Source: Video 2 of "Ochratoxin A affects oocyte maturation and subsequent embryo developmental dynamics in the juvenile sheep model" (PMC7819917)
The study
The authors expose juvenile sheep cumulus-oocyte complexes to the food mycotoxin ochratoxin A (OTA) during 24 h of in vitro maturation, then fertilise them in vitro, culture the embryos and assess maturation, fertilisation and embryo development.

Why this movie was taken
It is the OTA half of a pair of time-lapse recordings of representative embryos; the other file shows the vehicle control (1% methanol). OTA was present only during oocyte maturation; the time-lapse experiment used 10 µmol/L. The view is one embryo in an imaging dish, in black-and-white Hoffman modulation optics with green LED light (550 nm); there is no fluorescent marker. Images were acquired every 10 min from 6 h after IVF, during 8 days of culture. No clock or scale bar is visible in the frames supplied; the file repeats frames (about 381 distinct of 1142), so the interval between distinct frames and the exact span of the clip are unsure. The file's own caption gives no description.

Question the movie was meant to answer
How does an embryo from an OTA-exposed oocyte develop over time in culture, and how do its division timing, size and shape change?

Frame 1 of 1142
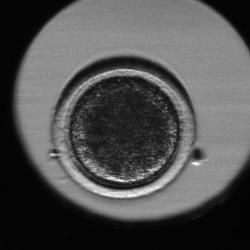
This is a presumptive sheep zygote: a single large cell inside its zona pellucida, the glycoprotein coat that sperm must penetrate and that later holds the blastomeres together. The surrounding cumulus cells, which feed and signal to the oocyte during maturation, are gone, leaving the zona almost bare. The cytoplasm is dark and granular, as expected for ruminant eggs rich in lipid droplets, and this hides any pronuclei. A paler granular rim may reflect uneven organelle distribution, although relief optics exaggerate shading at the edge.

Normally the fertilising sperm triggers calcium oscillations, meiosis II finishes, two pronuclei form, and cleavage follows about a day after insemination. Early divisions split the egg without growth and run on maternal RNA, protein and mitochondria; in sheep, the major activation of the embryonic genome comes around the 8–16-cell stage. Compaction and a blastocyst should then follow by about days 6–8.

OTA was present only during maturation, so the movie probes whether damage to that maternal legacy, or to the meiotic chromosomes, carries forward into development. For now the cell is round, undivided and intact, nearly filling its zona. With neither pronuclei nor a clear polar body visible, fertilisation cannot be confirmed.

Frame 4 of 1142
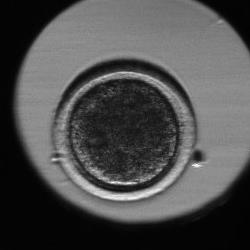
The presumptive zygote is still a single, round, undivided cell, which is expected over what is about half an hour at one image per 10 min, some 17 h or more before first cleavage would normally be due. The egg and its zona shift slightly together with the specks beside them, so this is drift and not cell movement, and the gap between plasma membrane and zona does not clearly widen.

The granular texture is rearranged and the paler rim looks thinner and patchier. Organelles may be moving in the cytoplasm: in other mammalian zygotes, calcium rises after sperm entry drive actomyosin-based cytoplasmic movements, and microtubules gather the pronuclei. However, a change this small could equally come from focus or compression, so it shows neither activation nor an OTA effect. Pronuclei remain hidden by the dark, lipid-rich cytoplasm, and fertilisation is still unproven.

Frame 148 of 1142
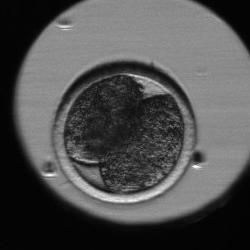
The egg has made what looks like its first cleavage, into two large, roughly equal blastomeres. Before that, the cytoplasm reorganised: lipid droplets and other organelles probably shifted as the dense central mass became bordered by paler granular cytoplasm, mainly on one side, while the cell came to fill more of its zona. This lasting pattern supports real cytoplasmic movement better than the earlier brief change did.

Furrowing was fast by comparison. The long-undivided cell acquired two opposing clefts, presumably as an actomyosin ring placed by the mitotic spindle pinched it. The clefts persist, arguing against a transient surface contraction, although overlapping dark cytoplasm hides the full boundary. The scalloped edge beside one cleft may be membrane blebbing or a polar body.

If the clip spans the full 8 days, cleavage fell around 23–27 h after IVF, a normal time for sheep. Activation is therefore likely, but parthenogenesis remains possible. OTA exposure evidently did not block this division.

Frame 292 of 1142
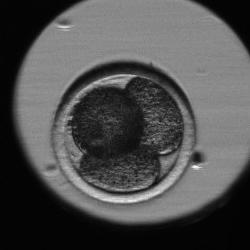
The embryo has entered its second round of cleavage. The two-cell stage held at first, then the paler blastomere split into two rounded daughters. The darker cell also came to show a much smaller, rounder profile, too small for an undivided half of the egg. It probably divided too, with its sister hidden beneath, so this is likely a four-cell embryo in overlapping layers. Only three cells are distinct, so a three-cell stage from asynchronous division remains possible.

Small blebs lined the dark cell's outer edge after the division and then largely subsided into a smoother contour. Actomyosin contraction during cytokinesis can push out such blebs, which then retract. Lasting fragments would suggest damage, and some debris may remain beside the zona.

If the clip spans 8 days, this cleavage fell about 34–39 h after IVF, followed by some 16 h without clear division. That could be a long third cycle, still run largely on maternal stores, but it does not establish arrest or an OTA effect.

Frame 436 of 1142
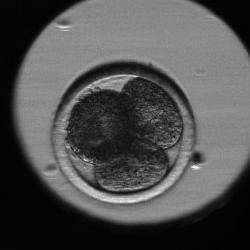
The embryo seems stalled at about the four-cell stage: its cells stay active but no division is visible. The two paler blastomeres keep their identity and roughly their size. The lower one slides gradually along the zona, while the dark cell spreads outward into the space beside it. The dark cell's once sharp, round border against its paler neighbour blurs, so contact may be broadening or the hidden sister shifting. Deep clefts remain, so this is not compaction.

A rough, beaded rim develops on the dark cell's outer edge and persists, with a small body nearby. The earlier blebs had subsided, so this suggests renewed cortical blebbing or early fragmentation without cytokinesis.

If the clip spans 8 days, it is about 79 h after IVF, some 40 h since the last clear division, when sheep embryos usually have eight or more cells. Delay or arrest now seems likelier than a long cycle, perhaps from spindle, DNA or mitochondrial faults. One embryo cannot pin that on OTA, and overlap could hide a division.

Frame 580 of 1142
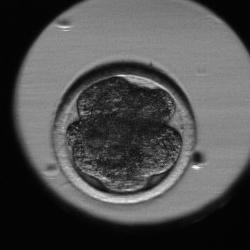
The embryo has resumed cleavage, so the earlier leaning towards arrest was wrong: the four-cell pause was a delay. At about 83 h after IVF (taking 10 min per frame) the dark mass loosens and its beaded rim smooths, favouring transient blebbing over fragmentation; by 85–87 h it shows overlapping rounded profiles, by division or by exposure of its hidden sister. The lower blastomere then slides along the zona and splits in two at about 94 h, the upper cell splits into unequal profiles at about 99 h, and a cell on the left splits at about 100 h.

Each of these furrows appears within about 20 min, so cytokinesis itself is quick and the delay lies between divisions. The cells are clearly out of step, with third-round divisions spread over many hours. Six rounded blastomeres come to line the rim around an overlapping dark centre, so the embryo probably has seven or eight cells. In the next 2–3 h the clefts shallow, leaving only a notch in the upper mass, but the scalloped outline argues against true compaction and no blastocoel is visible.

It is now about 103 h after IVF, late for this stage. Impaired maternal stores, damage checkpoints or slow genome activation could explain the delay; the movie cannot distinguish them or attribute it to OTA.

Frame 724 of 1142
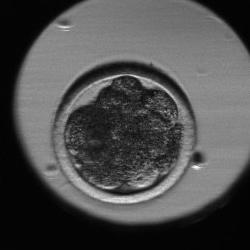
The embryo keeps cleaving, dividing the same cytoplasm into smaller and increasingly unequal blastomeres. The partly closed clefts of the upper mass reopen, and by about 108 h after IVF (taking 10 min per frame) three rounded profiles stand there in place of two, so another cell has probably divided, or one has surfaced. More small, rounded profiles then appear at the lower and right margins, and the cells shift around one another until a small blastomere protrudes at the top beside a broad, dark mass. About seven profiles now line the rim, so with hidden cells there are probably more than eight.

Between divisions the outline briefly looks fuller, but the clefts reopen, so there is no sustained compaction, in which E-cadherin adhesion and cortical tension flatten the contacts. Asynchronous or unequal cleavage could explain the size differences. Tiny bodies in the clefts may be blebs or fragments.

It is now about 127 h after IVF, when many sheep embryos are compacting. Continued division may mean the embryonic genome is becoming active, though the movie cannot show transcription.

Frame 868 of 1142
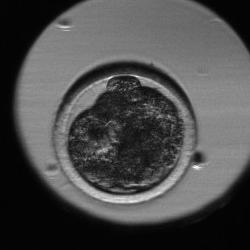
The embryo compacts around an excluded cell, opens a cavity for the first time, then collapses. Most blastomeres draw into one dark mass and its clefts shallow, probably as E-cadherin adhesion and cortical actomyosin flatten the contacts, while one small cell bulges out at the top from about 133 h after IVF (taking 10 min per frame). By about 140 h the mass fills the zona, the excluded cell is pressed out of view, and a pale crescent with a sharp curved edge opens inside: an early blastocoel, implying that outer cells have begun to seal and pump fluid inward.

Within about 20 min, at 141 h, the crescent vanishes and the embryo pulls back from the zona with a lobed outline. So sudden a loss suggests junctions that are still leaky, or contraction, more than slowed pumping.

For several hours cells bulge at the margins, including the left, before the outline smooths again. The excluded cell reappears as a round body, slides along the zona and flattens as the mass swells, so it seems weakly attached. In other mammalian embryos, excluded cells can be chromosomally abnormal or simply poorly adhesive; neither can be determined here. A pale patch returns by about 150 h, probably the cavity refilling. The four-cell delay did not prevent cavitation by about day 6.

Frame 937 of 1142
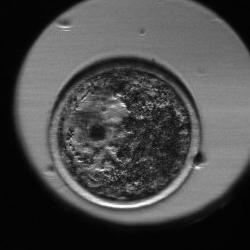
The embryo cavitates, collapses twice more, and then becomes an expanding blastocyst, so the pale patch noted earlier was the blastocoel. The patch first gains a sharp curved border and the embryo fills out; at about 153 h after IVF (taking 10 min per frame) it shrinks within 20 min, and it partly refills over about an hour. It fills the zona again, then collapses at about 157 h and stays small and lobed for over two hours. It then refills abruptly, and from about 161 h it stops merely filling the zona and starts to stretch it: the coat is about 7% wider and thinner by the end.

In mammalian blastocysts, Na⁺/K⁺-ATPase drives ions and water inward while trophectoderm tight junctions retain them. Leakage or contraction probably caused each collapse; expansion became sustained once the seal held. The excluded cell flattens whenever the embryo swells, rounds up in each collapse, then disappears from view, probably squeezed against the zona. The dark round body beside the cavity keeps its place in the dish while the embryo shrinks and swells around it, so it is probably a particle or blemish outside the embryo; an inner cell mass cannot be identified.

At about 162 h this is within the usual blastocyst window. OTA exposure did not prevent cavitation here.

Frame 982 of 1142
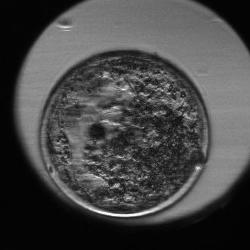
The blastocyst is expanding: the trophectoderm continues to pump fluid inward and hold it behind its tight junctions, so rising pressure stretches the zona. The embryo and its coat grow while the surrounding well stays the same size. Overall the zona's diameter increases by about a tenth, its wall thins clearly, and its edge advances over small particles that had sat just outside.

The seal is not yet perfect. At about 164 h after IVF (taking 10 min per frame) the blastocyst partly deflates: the zona recoils by about 6% within an hour, a sliver of perivitelline space reopens and the cavity dims. It regains its size within about two hours and, after a slower stretch, grows on. This slump is more gradual than the earlier collapses, as a slow leak might be, and the coat's quick return shows that its stretch is partly elastic.

Inside, dark granular cells first form a rounded border beside the cavity, then appear more spread out, while fluid remains visible as a pale strip against cells lining the wall. The cells are probably stretching and rearranging, perhaps with divisions that cannot be resolved. The dark mass may include inner cell mass, but overlapping trophectoderm hides it. The round dark body does not move as the embryo does, as expected of something fixed outside it.

At about 170 h the zona is strained but unbroken, so the embryo has not hatched.

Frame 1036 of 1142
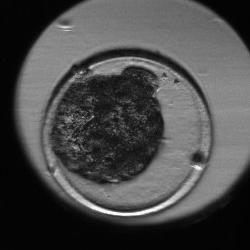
The blastocyst now cycles: it pumps itself up over about two to three hours, bursts down within 20 min, and refills. At 10 min per frame, collapses come at about 170, 173, 177 and 179 h after IVF. The first two cost about a third of its volume, the third about half. In the last the embryo pulls away as a dark, scalloped ball about 70% of the zona's inner diameter, having lost roughly 60% of its volume or more. Between collapses a dense cell mass with a sharp convex border stays on one side of the clear cavity, making an inner cell mass more likely than before.

The zona recoils by 5–8% each time and is stretched again as the embryo refills, so much of its stretch is elastic. Repeated refilling shows that the trophectoderm can reseal and keep pumping; recovery from this latest, deeper collapse remains to be seen.

A clear bump appears outside the upper-left zona just before the second collapse. During it, vesicles lie outside the coat with granular material just inside, and granular material marks the same place in later collapses. Trophectoderm may be pushing through a small breach, an attempted start to hatching, through which pressure vents; leaking junctions or actomyosin contraction could instead start each collapse. The dark body by the right wall has been there since the egg stage, so it is a stationary particle.

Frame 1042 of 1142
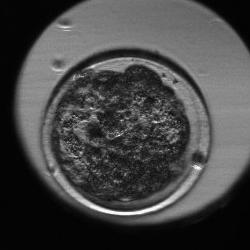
The blastocyst is re-expanding, so even this deep collapse is a pulse it can recover from, as it did from the earlier ones. Its diameter grows by about a fifth in roughly 40 min (taking 10 min per frame), reaching roughly 85–90% of the zona's inner width. If it stays near-spherical, its volume has risen by about 70%. Trophectoderm junctions have probably resealed, so Na⁺/K⁺-ATPase-driven ion transport can draw water in again, perhaps helped by relaxing cortical actomyosin. The dark interior breaks into paler patches, suggesting the folded wall is spreading and thinning, but no clear cavity has reopened. A rounded cell or lobe still bulges at the top.

The bump outside the upper-left zona is replaced by a separate rounded body just beyond the coat, while granular material stays just inside at the same place. A pinched-off trophectoderm bleb fits the vesicles seen there in earlier collapses, although loosened debris remains possible. The zona keeps its size, as expected while the embryo is too small to press on it.

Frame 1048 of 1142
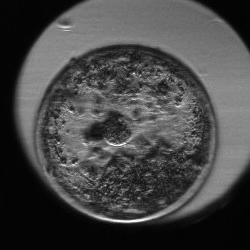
The blastocyst has recovered from the collapse: it fills the zona again, its cavity has reopened, and renewed pressure is stretching its coat. The embryo first spreads into the perivitelline space, absorbing the rounded lobe at its top. Once it meets the zona, the coat widens by about 7–8% and thins. The embryo's volume rises by roughly one-half to three-quarters in about an hour (taking 10 min per frame), so the trophectoderm is probably sealed and pumping well. As after the earlier collapses, the quick restretching suggests that much of the zona's recoil was elastic.

Pale fluid now spreads between granular wall cells and a broad dark mass below, a candidate inner cell mass that wall cells still overlap. A rounded granular cluster with a crisp edge comes into view within the cavity, probably a clump of cells or a fold of the wall; beside it the smooth dark body stays fixed in the dish, as before.

The detached body outside returns to the zona as a bump, suggesting something tethered there, either a trophectoderm bleb or loosely held debris. Hatching is not established.

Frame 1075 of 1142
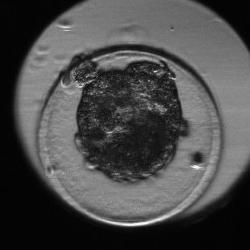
The blastocyst stretches its coat further, then collapses abruptly. While trophectoderm pumping holds pressure, the zona widens about 6–7%, mostly early, then nearly plateaus. The dark mass below gains a clearer edge against the cavity, strengthening the case for an inner cell mass. The embryo then shrinks to a dense body, losing roughly three-quarters of its volume within about 20 min (taking 10 min per frame), the deepest collapse so far. The zona recoils by about 5%, so its stretch is partly elastic. This cycle of filling lasted about six hours, longer than the two to four hours between recent collapses.

Before the collapse, bumps and clear vesicles multiply outside the upper-left zona. Afterwards, a granular lobe still links the embryo to that site, with clear vesicle-like bodies alongside. This strengthens attempted hatching: trophectoderm may be caught in a small breach, through which pressure vented. No gap is resolved, so leaking junctions or actomyosin contraction remain possible causes, and a loose-debris reading of the bump now looks less likely.

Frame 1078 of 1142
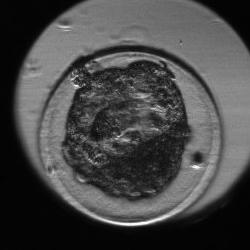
The blastocyst begins to re-expand almost at once, so this abrupt collapse, like the earlier ones, is not terminal. Within 20–30 min (taking 10 min per frame) the embryo widens by roughly 15%, about half again its volume if it stays near-spherical. Trophectoderm junctions have probably resealed enough for ion pumping to draw water back in, though relaxing actomyosin could contribute. The zona keeps its size, as expected while the embryo is still too small to press on it.

The interior opens from a dense body into curved folds and paler patches around a dark lower mass, probably crumpled trophectoderm unfolding beside the candidate inner cell mass; no clear cavity has reopened. Expansion is lopsided, mostly downward and sideways, while the upper-left lobe stays attached at the zona. This fits tissue caught in a small breach, but simple adhesion remains possible. The clear vesicle-like bodies there are no longer distinct, perhaps reabsorbed or covered by the lobe.

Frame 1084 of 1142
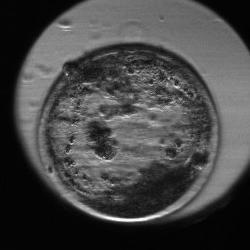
The blastocyst has again recovered quickly from a large collapse. Its diameter grows by about a quarter, roughly doubling the volume in about an hour (taking 10 min per frame), so the trophectoderm can evidently reseal and keep pumping. It meets the lower zona first, then the sides, and the gap at the top closes last. The zona has not widened, so the fluid has mainly unfolded the embryo, and restretching has yet to begin.

The crumpled interior opens into a broad cavity lined by granular wall cells. The dark lower mass flattens into a crescent against the wall, consistent with an inner cell mass, though overlapping trophectoderm could contribute. The apparently two-lobed dark body in the cavity is an overlap: a rounded granular cluster of cells or folded wall lies over the smooth dark body that stays fixed in the dish.

The upper-left lobe merges into the embryo's outline, and the bump outside the zona becomes distinct as the embryo fills. That fits trophectoderm pressed through a small breach, but no opening is resolved.

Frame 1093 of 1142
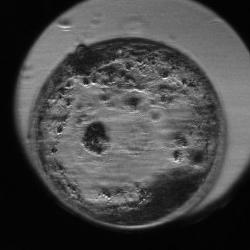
The blastocyst has begun stretching its coat again, so the refilling last time has now become pressurised expansion. As trophectoderm pumps fluid in, the embryo widens by about a tenth (roughly a third more volume) in about 1.5 h, taking 10 min per frame. The zona widens by about 7% and thins. Most of this comes early, then slows, probably as the restretched coat and epithelial tension resist further swelling.

The last crumpled folds open into clear cavity, with granular wall cells spread thinly around it. The dark lower crescent withdraws to one side, exposing granular cells it had covered, so some of that crescent was probably folded trophectoderm. The smaller dense patch is a better inner cell mass candidate. The granular cluster in the cavity shifts until it covers the fixed dark body, so the two look like one compact oval.

At the upper left the outside bump sharpens, gives way to a clear vesicle, then to a rounded bump slightly nearer the top, above persistently dark tissue inside the coat. This looks more like blebs forming and fading at one region than a single body travelling along the zona. It fits trophectoderm pressed at a small breach, but no opening is resolved and hatching is still not shown.

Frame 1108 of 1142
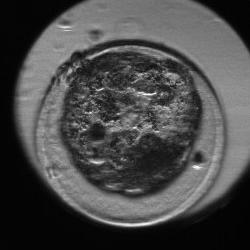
The blastocyst nears the limit of its expansion, then collapses once more. Over about 2 h (taking 10 min per frame), pumping widens the zona only another 3–4%. The dark crescent thins against the wall, probably stretched with the trophectoderm. Then, within 20 min, at about 190 h after IVF, the embryo loses roughly two-thirds of its volume, the cavity disappears and the zona recoils by about 6%. By the end it is already refilling, so the deepest point has passed.

The crescent bunches into a dense, convex mass on the same side, supporting a cohesive inner cell mass. The granular cluster is carried away with the shrinking embryo, uncovering the smooth dark body at its old place in the dish; the two are therefore separate, and the smooth one is not part of the embryo.

At the upper left, external vesicles swell and recede before the collapse; afterwards granular strands again tether the embryo there. Recurrence supports a small breach with trapped trophectoderm, which could vent fluid, though leaking junctions or actomyosin contraction remain possible. No gap or hatching is visible.

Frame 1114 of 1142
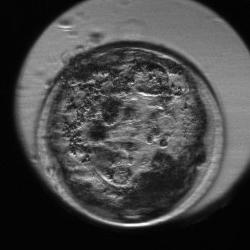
The blastocyst is refilling after its latest large collapse, so its trophectoderm still reseals and pumps ions, drawing water in. Over about an hour (taking 10 min per frame), the embryo widens by roughly 15%, about half again its volume if near-spherical. It nearly meets the lower zona, but a gap remains at the right. The coat has not widened, so the fluid is unfolding the wall and not yet stretching the zona.

Crumpled trophectoderm opens into paler fluid spaces crossed by folds, and a granular rounded cell or fold and small round bodies emerge; the latter may be shed fragments. The granular cluster now lies apart from the fixed dark body it once covered. The dense lower mass broadens but stays cohesive, as an inner cell mass would.

At the upper left, the strands are absorbed into the embryo, a clear vesicle appears outside, and the dark bump then gives way to fainter vesicles. This fits tissue moving at a small breach or blebbing there, but no opening is resolved.

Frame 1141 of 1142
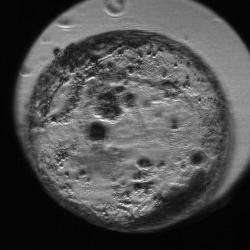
The blastocyst collapses again, recovers, and now appears to be starting to hatch. It first fills the zona, then loses roughly half its volume within about 20 min (taking 10 min per frame), at about 193 h after IVF. During the collapse, vesicles lie on both sides of the upper-left zona, joined by a thin strand, the best evidence yet for a small breach. Within about 1.5 h the trophectoderm has resealed, refilled the cavity and pressed on the coat again.

Granular tissue then bulges beyond the former zona contour at that site and, within about an hour, spreads into a broad crescent, bordered inside by a sharp line that may be the zona's edge. The whole outline is now up to about 10% wider. Pumping pressure probably drives trophectoderm through the weakened coat, though overlap hides any gap. Adherent debris now looks an unlikely explanation of the bumps at this site, although the round body floating above could be a shed vesicle.

The likely inner cell mass flattens against the wall. This OTA-exposed oocyte thus yielded a late-cleaving but expanding blastocyst near day 8; only comparison across embryos can test OTA's effect.

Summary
This embryo turned maternal stores into cells by cleavage, then into a fluid-pumping epithelium. Times take each file frame as one 10-min image from 6 h after IVF, which gives a clip of about 190 h. First cleavage came at about 23.5 h and the second from about 35.5 h. The embryo then showed no clear division at about four cells until roughly 83 h, made its next divisions out of step between about 83 and 100 h, and had probably more than eight unequal cells by 127 h. It compacted around one excluded cell and opened a first small blastocoel at about 140 h.

Trophectoderm, presumably through Na⁺/K⁺-ATPase and tight junctions, filled this cavity, but kept losing it. Early cavities collapsed at about 141, 153 and 157 h. Sustained stretching of the zona began at about 161 h, slackened at 164 h, and was broken by abrupt collapses at about 170, 173, 177, 179, 185, 190 and 193 h. Each took 20 min or less and was followed by refilling, usually within one to three hours. By 196 h tissue appeared to bulge through the upper-left zona, and a probable inner cell mass lay against the wall.

Two dark bodies are not part of the embryo. The one at the right wall is present outside the zona in frame 1, and the smooth round one in the cavity keeps the same place in the dish while the embryo shrinks and swells around it.

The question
The movie answers this partly. It shows clearly that this embryo from an OTA-exposed oocyte cleaved, compacted incompletely, cavitated and expanded. Frame 1 shows the single cell, 148 and 292 the early divisions, 436 and 580 the pause and late cleavage, 805–809 the first cavity, 937–982 expansion, and 987–1123 the repeated collapses. The coat's outer diameter grew by over a quarter by frame 1078. Frame 1141 supports the start of hatching without proving it.

Exact cell counts remain uncertain because dark cells overlap, and times rest on the inferred frame interval. The paired control recording, one embryo partly hidden at first, also has a long quiet spell, with several cells already present; it opens a clear cavity at about 158 h if timed the same way, and also deflates. So neither the delay nor the collapses can be assigned to OTA from this pair; that needs many embryos.

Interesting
1. *A long four-cell pause, then recovery.* Some 47 h passed without a clear division, yet each later furrow took about 20 min, so the delay lay between divisions. It could reflect DNA-damage checkpoints, weak maternal stores or slow genome activation. I am fairly sure of the delay and unsure of its cause. Labelled-histone imaging, with γH2AX and nascent RNA staining, in control and exposed embryos would test this.

2. *Rapid, repeated collapses, later near one zona site.* In frame 1036 the embryo shrinks to about the original egg's width, so nearly all its fluid was lost. From about 173 h, vesicles or tethered tissue recur at the upper left (1003, 1075, 1123), suggesting a breach that vents pressure. The earliest collapses show no such site, so junction leakage or contraction is likely to contribute. In human IVF, contracting blastocysts developed more slowly and were less often euploid [PMC6993166]. Zona labelling, cavity dye and myosin inhibition would separate the causes.

3. *A poorly integrated cell and a loose cluster.* A small cell stayed outside the compacting mass, and a granular cluster moves within the late cavity. They might be abnormal or dying cells, or folded wall; exclusion is fairly sure, identity unknown. DNA and caspase staining plus single-cell sequencing would test this.

